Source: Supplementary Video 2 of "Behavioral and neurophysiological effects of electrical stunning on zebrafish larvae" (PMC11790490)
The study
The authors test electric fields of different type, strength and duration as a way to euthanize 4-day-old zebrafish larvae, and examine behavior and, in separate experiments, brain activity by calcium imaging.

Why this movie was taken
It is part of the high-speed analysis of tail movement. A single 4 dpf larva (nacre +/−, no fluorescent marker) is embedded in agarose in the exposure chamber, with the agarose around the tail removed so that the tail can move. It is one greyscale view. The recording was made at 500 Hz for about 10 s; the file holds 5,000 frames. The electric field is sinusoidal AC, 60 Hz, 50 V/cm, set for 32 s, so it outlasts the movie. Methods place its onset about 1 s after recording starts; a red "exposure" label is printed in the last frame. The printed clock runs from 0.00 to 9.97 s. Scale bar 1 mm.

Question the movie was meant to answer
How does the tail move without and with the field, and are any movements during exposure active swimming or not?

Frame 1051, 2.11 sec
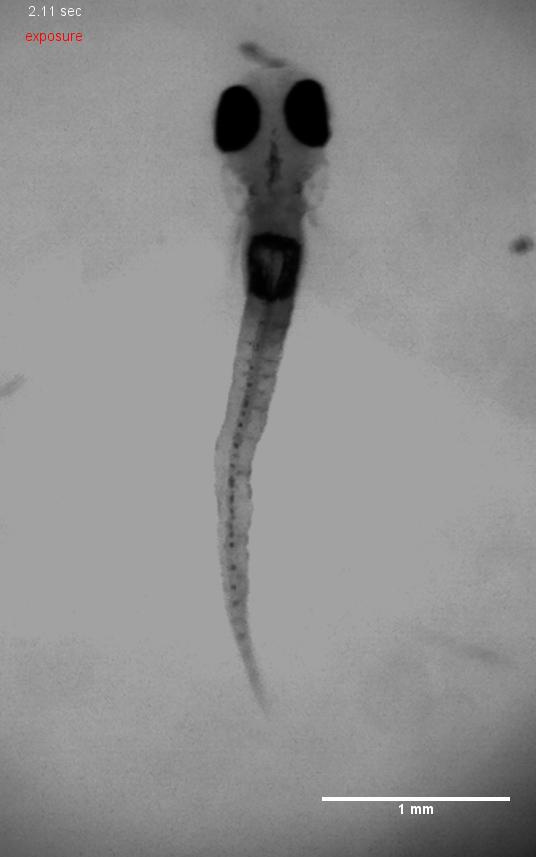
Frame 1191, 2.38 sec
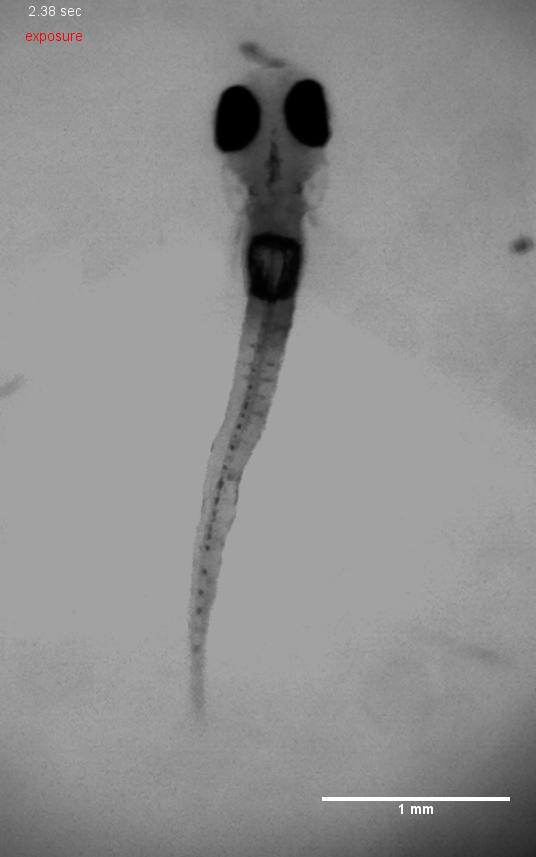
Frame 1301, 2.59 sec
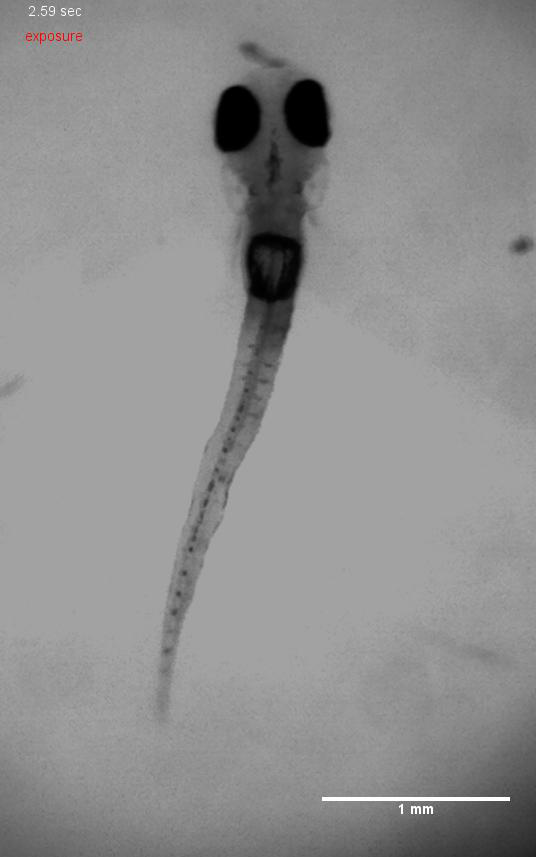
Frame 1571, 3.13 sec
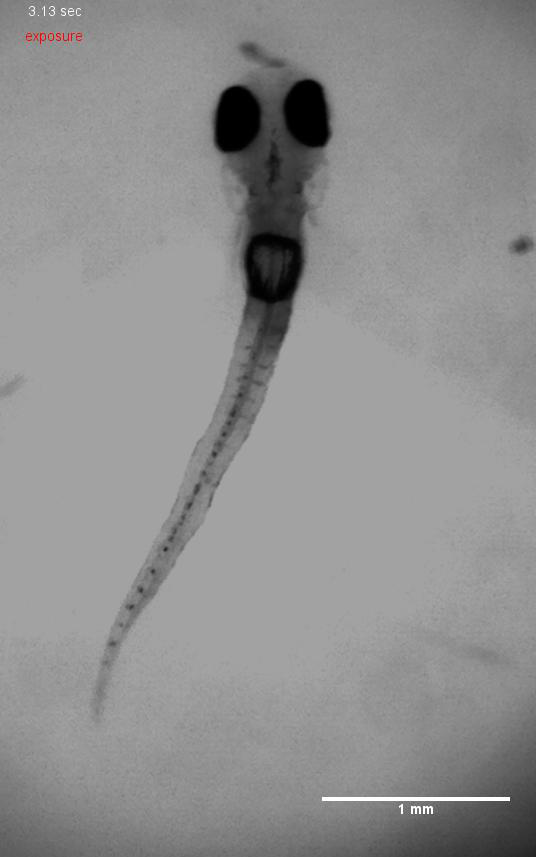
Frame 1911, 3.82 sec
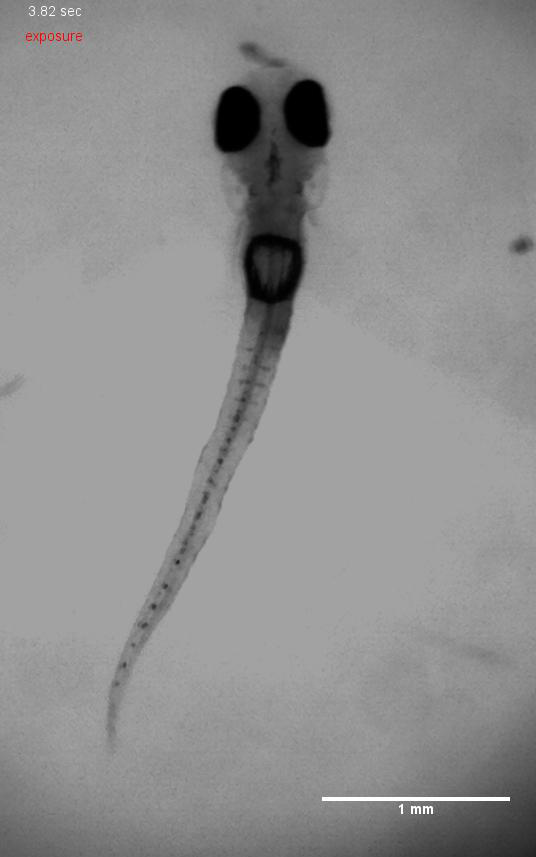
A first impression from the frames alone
The field-rhythm bend runs tailward, so a 60 Hz movement would carry a real head-to-tail phase lag. Seen: in repeated cycles (about 2.11–2.38, 2.41–2.59 and 4.07–4.30 s) the caudal curve moves from the caudal third to near the tip before the tail straightens and curves again. The notes treat this as a slowed 60 Hz movement but do not convert the lag. Inference: images 18 ms apart are slightly longer than one 60 Hz cycle (16.7 ms), so sampling keeps the true order of events. An apparent lag of 0.1–0.2 s then corresponds to roughly 7–15 ms of real time. Simple simultaneous twitching of all segments does not predict such a lag. Candidates are a passive bending wave in a viscously loaded tail, segments with different contraction speed, conduction along motor axons, or spinal circuits entrained by the field. The last would blur the line between active swimming and direct stimulation.

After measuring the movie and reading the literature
Field-driven tail beat runs late toward tip
In one zebrafish larva shaken by a 60 Hz electric field, the far part of the tail followed the middle by up to about half a cycle (8 thousandths of a second), so it did not bend all at once, but a flexible tail moving through water could explain this without swimming and the cause was not tested.

What was not tested comes first: no nerve block, dead larva, field waveform or second fish is available, so the cause of the lag is inferred. All counts are from one larva.

The larva, held by the head in a 60 Hz field, moves its free tail at the field's rhythm. The paper argues that this is not swimming because the tail "contracted at once". The first reader thought that the bend travels tailward.

It does, caudally. Decoded frames are 18 ms apart by the clock, so a 60 Hz beat, which the paper's spectrum shows, appears slowed in true order. The fitted slowed rhythm, about 4.6 Hz, is slightly above the expected 4.44 Hz, unexplained. The caudal tail follows the mid-tail in 10 of 10 separate windows between 1.44 and 4.86 s, by 1.6 to 8.7 ms; half a cycle is reached in 4 of 10, three of them the large beats from 2.1 to 3.1 s. The first window and the last two are weak. A synthetic in-phase beat on the same drift gave no such lag in any of the 7 usable windows. A known wave, the spontaneous bout, is detected.

It is not a full swimming wave. During the two largest-beat windows the rostral tail runs slightly the other way; in the other eight it lags tailward at small amplitude. The large beats are mostly standing (index 0.3, against 0.84 in the bout).

The reader held that simultaneous contraction could not give the lag. That is not supported: an elastic tapered beam in water, driven in phase over its anterior 40-50%, gives R2 about 0.95 at a stiffness near that cited for larval fish. But the model is flexible. Whole-tail in-phase drive fails (0.56). A travelling drive does as well and better late. Stiffness falls under both. The lag does not follow tail length (Spearman 0.16, p=0.65), against a simple stiffening account. I put passive mechanics at 0.6; spinal entrainment and graded muscle or conduction delays stay open.

Fig. 3d shows only about 1.65-2.05 s, as displacement, where I find about 2 ms of displacement lag; the paper's sentence does not hold for the larger beats that follow.

Passive larva-sized bodies swimming at 60-100 Hz are published (PMC8099186). What is left as new is one live, field-driven case, and a caution: caudal lag by itself does not tell active swimming from direct drive. The full 500 Hz record with and without neuromuscular block would decide.

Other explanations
(1) Spinal circuits entrained at 60 Hz. For: larvae reach 90-100 Hz (PMC7481021); lag from s=128 to 340 (167-201 deg in 9 of 10 windows) is like the spontaneous bout (188 deg); a travelling drive fits the beam; small rostral lag after 3.15 s. Against: no rostral tailward lag during the largest beats, low travelling index then. Not excluded. About 0.15.
(2) Graded contraction speed or axonal conduction along segments. For: a travelling drive fits. Against: little or reversed rostral lag at the largest beats. Untested. About 0.15.
(3) Reversed or false order through sampling. Clock gives 18 ms; order would reverse only if the true motion were near 51 Hz, whereas the paper's spectrum peaks at 60 Hz. About 0.03.
(4) Drift, detrending or midline sliding. The in-phase control returned no such lag; sliding is small. About 0.02.
The remainder (about 0.05) is other or mixed.

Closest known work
Nearest, opened: PMC8099186 (passages): millimetre robots with a driven magnetic head and passive elastic body, stiffness about 1e-11 N m2, swim like larval zebrafish at 30-100 Hz. Same: passive body, scale, frequency. Differs: robot, head drive. Left as new: the caudal lag measured in a live larva driven by a 60 Hz field, in one fish.
PMC7481021 (passages opened): larval zebrafish curvature wave at less than half the bending-moment wave speed, example at 69 Hz; voluntary swimming.
PMC2518218 (passages opened): taper and passive viscoelasticity create lags in an anguilliform swimmer model with travelling neural drive.
PMC4121177, PMC8947762 (abstract openings only): electrically evoked contraction in zebrafish.
PMC11790490 (source, passages opened): says the tail contracts at once. Its ref. 37 on pseudo-forced swimming was not read.

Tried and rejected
Reopening the main file for other frames (not in the list). Motion blur as evidence of fast motion: width did not follow speed and tip blur came once per cycle, so focus or roll is as likely. Curvature phase: too small rostrally. Loose segmentation for the quiet control: glitches. Whole-tail in-phase drive: poor fit. Model discrimination: not decisive. Lag tracking tail re-lengthening: not supported, withdrawn. My earlier statement that the rostral tail has no tailward lag holds only for 2 of 10 windows and is narrowed.

